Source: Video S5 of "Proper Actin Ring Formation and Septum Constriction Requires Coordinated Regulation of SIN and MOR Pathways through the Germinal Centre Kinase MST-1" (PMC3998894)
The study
The authors characterise MST-1, a germinal centre kinase, and ask how it relates to two kinase networks, the septation initiation network (SIN) and the morphogenesis network (MOR), during septum formation. They film living hyphae of wild type and of a strain deleted for mst-1.

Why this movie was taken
It is the wild-type reference for the Lifeact-GFP movies of the mst-1 deletion strain. Lifeact-GFP (green) labels F-actin; no other colour is seen in the two frames checked. One panel shows a hypha running diagonally, with part of another at the upper right. The caption calls it a 4D reconstruction of z-stacks in time lapse, from live confocal imaging; whether each frame is a projection or a single plane is not stated. Scan intervals are given only as 0.5 to 3 s, for periods up to 40 min, in the caption; the exact interval and length of this movie are unsure. The file has 36 frames. No clock or scale bar is visible in the two frames checked.

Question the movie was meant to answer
How is F-actin arranged in a wild-type hypha around a septation site, and how does it change over time?

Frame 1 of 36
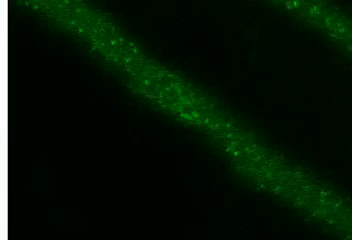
Neurospora hyphae are multinucleate tubes with shared cytoplasm, partitioned by cross-walls (septa) that usually keep a central pore. In earlier work on this fungus, a septum begins when a loose tangle of actin cables gathers at the cortex and condenses into an actomyosin ring. The ring then constricts as membrane folds inward and new wall is laid down behind it. The SIN kinase cascade promotes this assembly, while the MOR network, best known for polar growth, must be coordinated with it. The study asks where MST-1 fits, and this wild-type hypha shows the normal actin sequence against which the mutant is judged.

At this moment the hypha has no recognisable ring: no continuous Lifeact-GFP band crosses it. F-actin instead sits mainly in small puncta scattered along the hypha and in its neighbour, probably Arp2/3-dependent endocytic patches, with a few faint short strands that may be cables. The haze between them probably combines unbound or G-actin-bound Lifeact with out-of-focus filaments. Patches cluster along one flank in mid-hypha, and a few others lie roughly crosswise a little farther along. Either could be an early septation site or a chance grouping; only persistence and filament recruitment would tell.

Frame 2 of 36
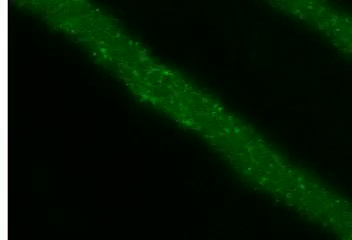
The hypha is still remodelling its cortical actin without building a septum: its Lifeact-labelled puncta have almost entirely rearranged, and no band or cable tangle spans the tube. The roughly crosswise group seen earlier has not persisted, which favours a chance grouping there. On the mid-hypha flank, actin is still enriched near the earlier cluster, but it is more diffuse. Another irregular accumulation now lies on the same flank nearer the hypha's upper end, with a bright patch and short strand on the opposite side.

Such rearrangement fits endocytic patches, whose branched actin typically assembles and disassembles within tens of seconds in other fungi, though cytoplasmic flow could also carry puncta along. The hypha also looks broader, with more patches at its margins, so a change of focal plane could account for part of the difference. The paired flank accumulations could be early cortical recruitment, but two frames cannot separate that from ordinary turnover.

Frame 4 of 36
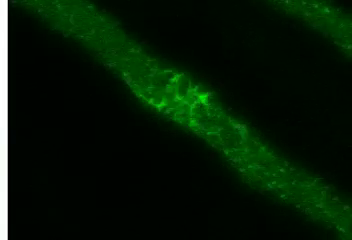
The hypha now appears to be committing a stretch of its cortex to septation: F-actin has changed there from scattered puncta into a tangle of cables. First a bright cable lay along one flank while short curved strands appeared across the tube. The strands have since become a coarser mesh with bright nodes on both flanks, matching the septal actin tangle known from earlier Neurospora work. It forms where the paired flank accumulations sat, so those were more likely early recruitment than ordinary turnover.

Myosin II and tropomyosin are part of such tangles from the outset in this fungus, so they probably bundle these cables; the nodes may be where cables converge. What makes the filaments is open: tangles still form without the formin BNI-1, and some filaments may be recycled from an earlier septum (PMC4011870). The mesh still spans more than a hyphal width along the tube, and no single ring has formed. Dark oval gaps may be openings in the mesh, or nuclei or vacuoles excluding actin. Puncta have thinned toward the upper end but persist toward the lower end, which could reflect actin redistribution or a focal change.

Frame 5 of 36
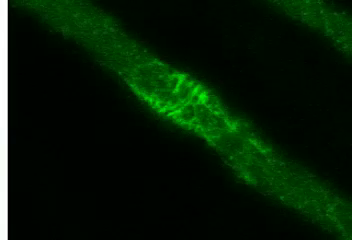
The hypha is still adding filaments to the septal tangle, and some are now aligning across the tube. Where frame 4 showed a coarse mesh around isolated nodes, several thick, roughly parallel cables now run obliquely crosswise, reaching from one actin-rich flank toward the other. The brightest node persists beside them, perhaps as an anchoring or convergence point. Myosin II and crosslinkers probably pull the filaments into bundles as more are assembled or recruited. Crosswise alignment is what a future ring needs, yet the tangle has not compacted: it now covers roughly three hyphal widths, with new accumulations on both sides toward the lower end.

The dark oval gap beside the upper flank has given way to cables, so it was a transient opening or an organelle that moved. Distinct puncta are now sparse on both sides of the tangle, consistent with actin redistribution, but they also look fainter in the neighbouring hypha, so focus may contribute.

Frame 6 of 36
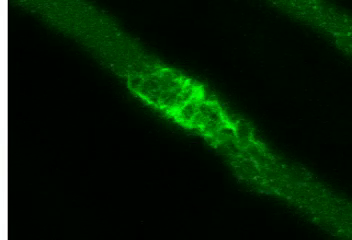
The hypha is concentrating actin at two opposed cortical sites while its septal tangle is still growing. The node on one flank has enlarged, merging with a crosswise cable beside it, and a second has built up on the opposite flank. A slightly oblique cable now joins them where several separate cables ran before. Myosin II pulling and crosslinking probably merge the filaments, and this linked pair may mark the plane of the future ring. Lifeact signal has roughly doubled in this central stretch, so bundling is local so far: the tangle is no shorter, and mesh actin has increased toward the lower end too, as branching strands, although one outlying accumulation on the lower flank has gone.

Cables now outline rounded dark spaces. One beside the new node has kept its place since frame 5, as expected of a mesh opening or an actin-excluding nucleus or vacuole. Puncta remain sparse outside the tangle but are distinct in the neighbouring hypha, which modestly favours redistribution over defocus.

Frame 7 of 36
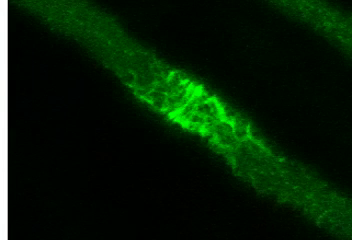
The hypha is strengthening one crosswise actin bundle within the tangle. The two opposed nodes have come almost into register along the hypha, and the cable joining them has become straighter, more continuous and nearly perpendicular to the hyphal axis. Myosin II tension and crosslinking could straighten and thicken it. This supports the linked pair as a candidate ring plane, but it is not yet a ring, because heavy flank cables and mesh still extend well to its lower side.

Reorganisation is uneven. Toward the upper end, the long flank cable has faded into shorter fragments, and short crosswise bars line the opposite flank, as if longitudinal filaments were being disassembled or realigned. Toward the lower end, one flank cable has thickened, and a junction of thinner strands persists. Finer mesh has replaced the rounded dark space beside the lower node, so it was probably a changeable gap or a mobile organelle. Puncta are about as numerous in the neighbouring hypha as in frame 6 and no sparser here, so the earlier thinning was not a lasting depletion.

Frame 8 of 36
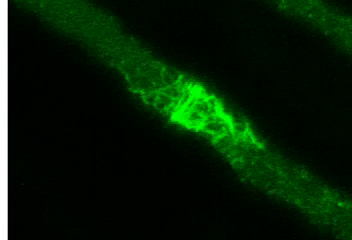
The hypha is compacting its septal tangle unevenly: the upper outskirts thin while the core and the lower side still gain actin. The two opposed nodes have held their positions and grown, which strengthens the case that they are stable cortical anchors. What I called one crosswise bundle now resolves into several near-parallel cables converging on the lower node. Myosin II and crosslinkers probably gather them, and the formin BNI-1, which in wild-type Neurospora arrives around the tangle's peak, could add filaments (PMC4011870); Lifeact does not show it.

Toward the upper end, the short crosswise bars and flank fragments have largely given way to a fine, faint mesh, consistent with filaments being disassembled or drawn inward; the frames cannot distinguish these. Toward the lower end, actin remains heavy: one flank cable is thicker and more continuous, and thinner strands still branch beyond it. One-sided compaction is also usual in earlier Neurospora work. Because the dense mesh lies mostly on that side of the linked nodes, the final ring plane could still shift that way. There is no closed ring or clear ingrowth yet.

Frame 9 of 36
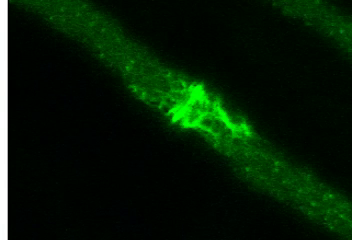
The hypha is compacting the septal tangle from both ends while bundling its core. The near-parallel cables between the two opposed nodes have largely merged into one thick crosswise bundle, frayed where it meets the lower flank, as if separate filaments were still being gathered there. Crosslinking and myosin II pulling probably drive this merging.

Toward the lower end, the outlying flank strand has gone and a compact clump now ends the cable nearer the core, suggesting retraction, though disassembly or movement out of focus could look similar. Much of the fine mesh between the flank cables has cleared, leaving larger openings bordered by heavier cables. The linked nodes have kept their place, so they remain the best candidate ring plane, but a second, branching bundle beside the lower node means that actin has not yet resolved into one ring.

Puncta are distinct again in both hyphae while the tangle stays bright. Earlier work on this fungus reports actin patches absent during the tangle stage and returning as the ring forms (PMC4011870), so their earlier scarcity may have been partly real; focal change remains the alternative.

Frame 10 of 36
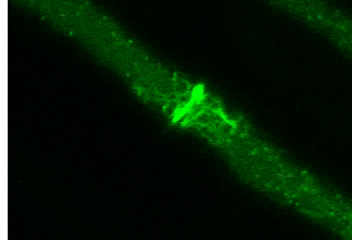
The hypha has now resolved its septal tangle into one dominant band, probably the assembling contractile ring seen side-on. The frayed bundle between the two opposed nodes has become compact and smooth-edged, spanning nearly the full hyphal width in the plane the nodes have marked since frame 6. That makes the shift toward the lower end I allowed for in frame 8 unlikely.

The competing branched bundle beside the lower node has dimmed into thinner cables, some roughly parallel to the band, and the opposite flank cable has narrowed and lost its terminal clump. Myosin II and crosslinkers are probably packing filaments into the band while peripheral cables are drawn in or disassembled; dimming alone cannot separate these routes. A fine mesh remains on both sides, so condensation is incomplete.

The band is still thicker at one flank, and this view cannot show whether it closes around the cortex. Its span has not clearly shortened, so constriction is not yet evident.

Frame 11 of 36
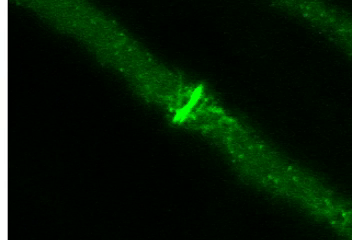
The hypha has finished most of the packing of its septal actin: the band is now straighter and more even in width, and the tangle around it is breaking up. The swollen node at the upper flank has slimmed into the band, as if its filaments had spread along the ring or been lost. The separate cable that lay parallel to the band at the lower flank is gone, and the band's end there is broader and slightly forked, which suggests that the cable was pulled in sideways, probably by myosin II and crosslinkers.

The long flank cable toward the lower end has fragmented into dim, short pieces rather than visibly sliding inward. That favours severing and disassembly, perhaps by cofilin, for at least this part of the tangle, although a focal change could contribute. Faint mesh and small spurs still touch the band.

The band's span is essentially unchanged, so the probable ring is maturing without evident constriction.

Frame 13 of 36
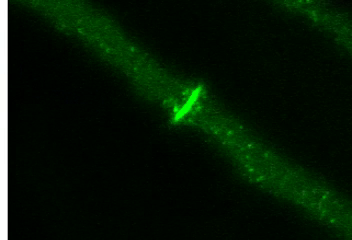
The hypha has turned its septal tangle into an isolated, compact band, completing the condensation that was still unfinished in frame 11. Most of the mesh toward the lower end went first, leaving flank remnants that then disappeared, while the band lost its forked end and became thinner along the hyphal axis. Crosslinking and myosin II probably packed its filaments more tightly, though net filament loss would also thin it; the signal is too bright to compare actin content. The cable remnants faded in place, which again favours disassembly over inward sliding for this late material.

Actin puncta now flank the band closely, first mainly on the upper side, then on both. They may be endocytic patches recycling membrane or wall-synthesis proteins, as patches at septation sites in other fungi are thought to do, or the last scraps of mesh; their persistence will help decide.

The band still spans nearly the same width, so tightening along the axis has preceded any evident constriction.

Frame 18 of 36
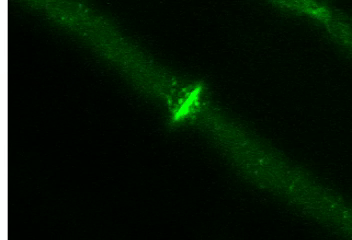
The hypha is holding its septal band at nearly full span while maintaining a zone of active actin patches around it. The puncta beside the band have persisted as a population and become more clearly clustered, mostly on the upper side, although their individual positions change from frame to frame. That makes leftover mesh unlikely and favours continually renewed endocytic patches, probably retrieving membrane and wall-synthesis proteins as vesicles deliver material for the septum. Lifeact alone cannot show that delivery or any new wall. A few puncta also lie farther out on the upper side.

The band's slight bend has straightened, consistent with tension, but its ends have barely moved inward, so constriction is at most just beginning. Puncta elsewhere in the hypha come and go, giving no firm evidence of depletion.

In the neighbouring hypha, actin has brightened into a clump with strand-like extensions. This could be the start of another septal tangle, or a focal change; persistence would decide.

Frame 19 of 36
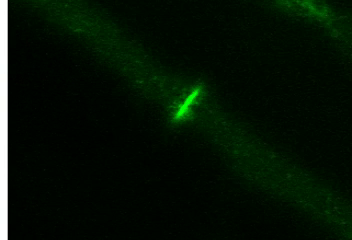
The hypha is keeping its septal actin in one tight crosswise band, and constriction cannot be read from this step. The band looks thinner along the hyphal axis and roughly an eighth shorter, which would fit myosin II tightening the ring or net filament loss. However, cytoplasmic Lifeact has dimmed by about a third and puncta have faded throughout the hypha, so a change of focus or signal could produce the same narrowing. The ends still lie near the flanks, and one step is too little to call ingrowth.

The patches beside the band have lost their crisp outlines and become a low haze with short wisps, mostly close to the band. Endocytic patches turn over fast enough to vanish between frames, but the general dimming makes defocus at least as likely, so this does not show that patch activity has stopped.

In the neighbouring hypha, the actin accumulation persists as a looser, strand-like stretch. That modestly favours a second early tangle over a passing focal effect, though no crosswise band has formed there.

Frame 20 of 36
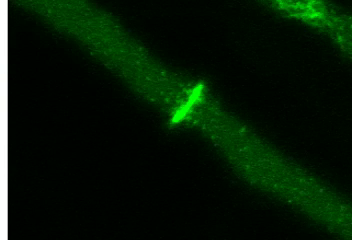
The hypha is still holding its septal ring at about full span, so constriction has not measurably begun. The band again reaches both flanks and looks thicker, while cytoplasmic Lifeact and puncta have brightened all along the tube. A contractile ring would not be expected to relax and re-tighten in step with the whole cytoplasm, so the slight shortening and thinning in frame 19 was most likely a focus or signal change.

Patches are distinct again on both sides of the band, still densest on the upper side. Their loss was therefore also largely optical, and the septation site probably keeps renewing endocytic patches throughout this waiting phase.

In the neighbouring hypha, the accumulation now resolves into a mesh of cables with bright nodes, much like this hypha's tangle around frame 4. General brightening exaggerates its intensity, but its network form and persistence make a second septal tangle the likelier reading. It has no crosswise band yet, so the two hyphae are apparently at different stages of the same sequence.

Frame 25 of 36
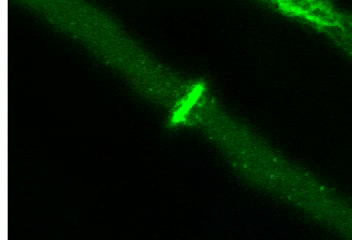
The hypha is still holding its septal ring at full span, so a long stable phase separates ring assembly from any visible constriction. The band's ends have stayed at the flanks, and it has become more even and slightly broader along the hyphal axis. Cytoplasmic Lifeact is no brighter, so general brightening does not explain the broadening. Added filaments could, but so could patches crowding against the band and blending with it.

Those patches have changed position in every frame yet never left the site. They have shifted between the two sides, and several now lie close against the lower face, so the earlier upper-side bias was not a fixed polarity. This supports continual endocytic renewal, probably balancing vesicle delivery while the ring matures.

In the neighbouring hypha, the mesh has coarsened into heavier cables, mostly running along the flank, with dark openings between them. This strengthens the case for a second septal tangle that is bundling its filaments but has not yet formed a crosswise band in view.

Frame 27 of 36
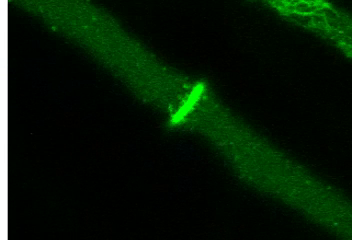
The hypha is still holding its septal ring at full span, with both ends at the flanks, while patch actin continues to turn over around it. Patches and wisps were beside both faces two frames ago; they have now largely gone from the lower face and sit mainly on the upper side, including small clusters near both flanks. As the lower face cleared, the band's edge there became smoother, so patches blending with the band probably explain at least part of the broadening in frame 25, rather than added filaments. The ring therefore seems stable in size while endocytic patches are probably renewed beside it.

In the neighbouring hypha, the heavy flank cables have given way to a more open network of thinner, branching strands, and actin now reaches farther along its lower flank. The coarsening I reported in frame 25 was thus not steady progress towards a ring: this tangle is still remodelling, or a different cortical level is in focus, and no crosswise band is visible.

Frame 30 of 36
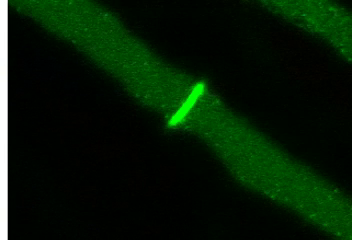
The hypha is holding its septal ring at full span, but the actin patches beside it have now largely gone. They faded stepwise: a few remained on the upper face at first, then both faces became almost bare and the band looked smoother and narrower along the axis. Endocytic retrieval at the septum may be slowing, but the hypha also looks broader with more even cytoplasmic Lifeact and puncta mostly at its margins, so focus may have moved deeper, away from cortical patches. The band's ends have not moved inward, so its narrowing is not constriction.

In the neighbouring hypha, the cable mesh thinned over the same frames into scattered puncta and haze, without forming a crosswise band in view. The tangle may have disassembled or condensed beyond the panel edge, but the simultaneous loss in both hyphae makes a focal shift at least as likely. My reading of it as a septal tangle therefore remains plausible but unconfirmed.

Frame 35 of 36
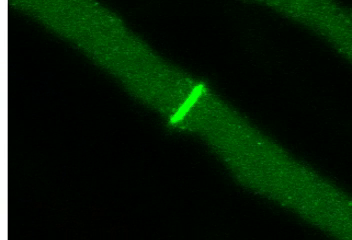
The hypha may now be starting to constrict its septal ring, but the evidence is weak. The band stayed at full span for the first steps after frame 30, then became roughly a tenth shorter, with both ends drawn slightly inward. Unlike the brief shortening in frame 19, this has lasted three frames without marked cytoplasmic dimming or a matching narrowing of the hypha. Yet the band is no shorter than in frames 20–26, before the hypha broadened in view, so a small focal change is still possible. If it is real, myosin II has begun closing the ring, probably as chitin and glucan synthases build wall behind it; Lifeact shows neither membrane nor wall.

Small patches and wisps have returned beside both faces, now mainly near the band's two ends. The clearing in frame 30 was therefore not a lasting end to patch activity, and endocytic recycling may continue where membrane would be folding inward.

The neighbouring hypha still has only scattered puncta and haze. Its mesh has not returned even as septal patches reappeared here, which makes disassembly or movement beyond the panel somewhat likelier than a passing focal shift.

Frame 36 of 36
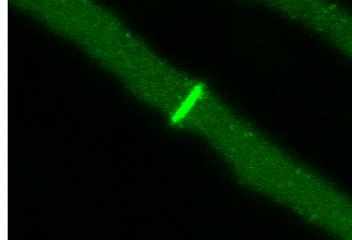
The hypha ends the movie with its septal ring intact and, at most, barely into constriction. The band keeps the slightly shortened span seen in frame 35, with both ends perhaps a shade farther in. That extra step is within frame-to-frame variation, but the persistence of the shorter span modestly supports slow closure, probably driven by myosin II and paced by wall synthesis behind the ring. The wisps below the lower end have shrunk to a small patch close against the band, while a little patch actin remains near the upper end, consistent with continued endocytic turnover at the rim.

In this wild-type hypha, scattered patches gave way to a cortical cable tangle, which condensed into one band and then held for a long stable phase. Closure to a pore is not shown. The neighbouring hypha has only a small cluster of puncta, so whether its earlier mesh was a septal tangle remains unresolved.

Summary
Neurospora hyphae divide their shared cytoplasm with septa, which are built behind an actomyosin ring. Times are frame numbers because the scan interval is unsure. In frames 1–2, F-actin sat in scattered, changing puncta, probably endocytic patches. By frame 4, a cortical tangle of cables occupied more than a hyphal width of the tube, and by frame 5 roughly three. In frames 5–9, filaments aligned crosswise and merged between two opposed nodes, probably through crosslinking and myosin II pulling. Tangle actin peaked near frame 8, clearing first from the upper side. One band dominated by frame 10. The surrounding mesh faded or fragmented, leaving the band isolated by frame 13. It then held at nearly full span, with changing patches beside it, until at least frame 30; a dip in frame 19 reversed at once and was probably optical. In frames 35–36 it was roughly a tenth shorter than in frames 30–32, but no shorter than in frame 11 and close to its span in frames 20–26, so constriction is not established. Ingrowth and pore formation were not seen. A neighbouring hypha formed a similar mesh around frames 18–27, which was gone by frame 30.

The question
The movie answers this partly. Around a wild-type septation site, F-actin passes from scattered puncta (frames 1–2) through a broad cortical cable tangle (frames 4–8) to one compact crosswise band (frames 9–13). Crosswise bundles merge into the band, while at least some outlying cables fade in place. Changing patches then flank a persistent band (frames 13–27), and few remain by frame 36. This assembly sequence is clear and matches the tangle-to-ring sequence reported for this fungus (PMC4011870). Less clear are whether the band is a complete ring, because it is seen side-on, and whether it constricts. One hypha without a firm timescale gives no rates or variability, and the movie alone cannot show what MST-1 does.

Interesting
1. Two opposed actin nodes were linked by frame 6, came into register by frame 7 and marked the final band's plane before the tangle condensed. They may be cortical anchors that help position the ring, or merely the first sites of convergence. I am confident of the correspondence but not of causation. Formin BNI-1 and the anillin-like BUD-4 are not needed for a tangle to become a ring (PMC4011870), so imaging myosin II with Lifeact, then ablating one node, would be a better test.

2. The band stayed near full span for at least seventeen frames after becoming isolated, while patches changed around it. Earlier work found about two minutes between ring assembly and constriction, slightly less than the assembly itself took (PMC4011870). Here the pause lasted about twice as many frames as assembly, so it is unusually long if frames are evenly spaced. Closure may wait for wall synthesis or a SIN-dependent signal, or imaging may have slowed it. The pause is fairly certain; its cause is a guess. Imaging Lifeact with chitin synthase, a membrane dye and fimbrin, with or without synthase inhibition, would help.

3. The neighbouring hypha's mesh disappeared without a visible band. It could be an aborted septum, which has been seen in Neurospora (PMC4011870), condensation beyond the panel, or a focal change. My confidence is low. Wider, complete z-stacks across many hyphae would show how often tangles abort.

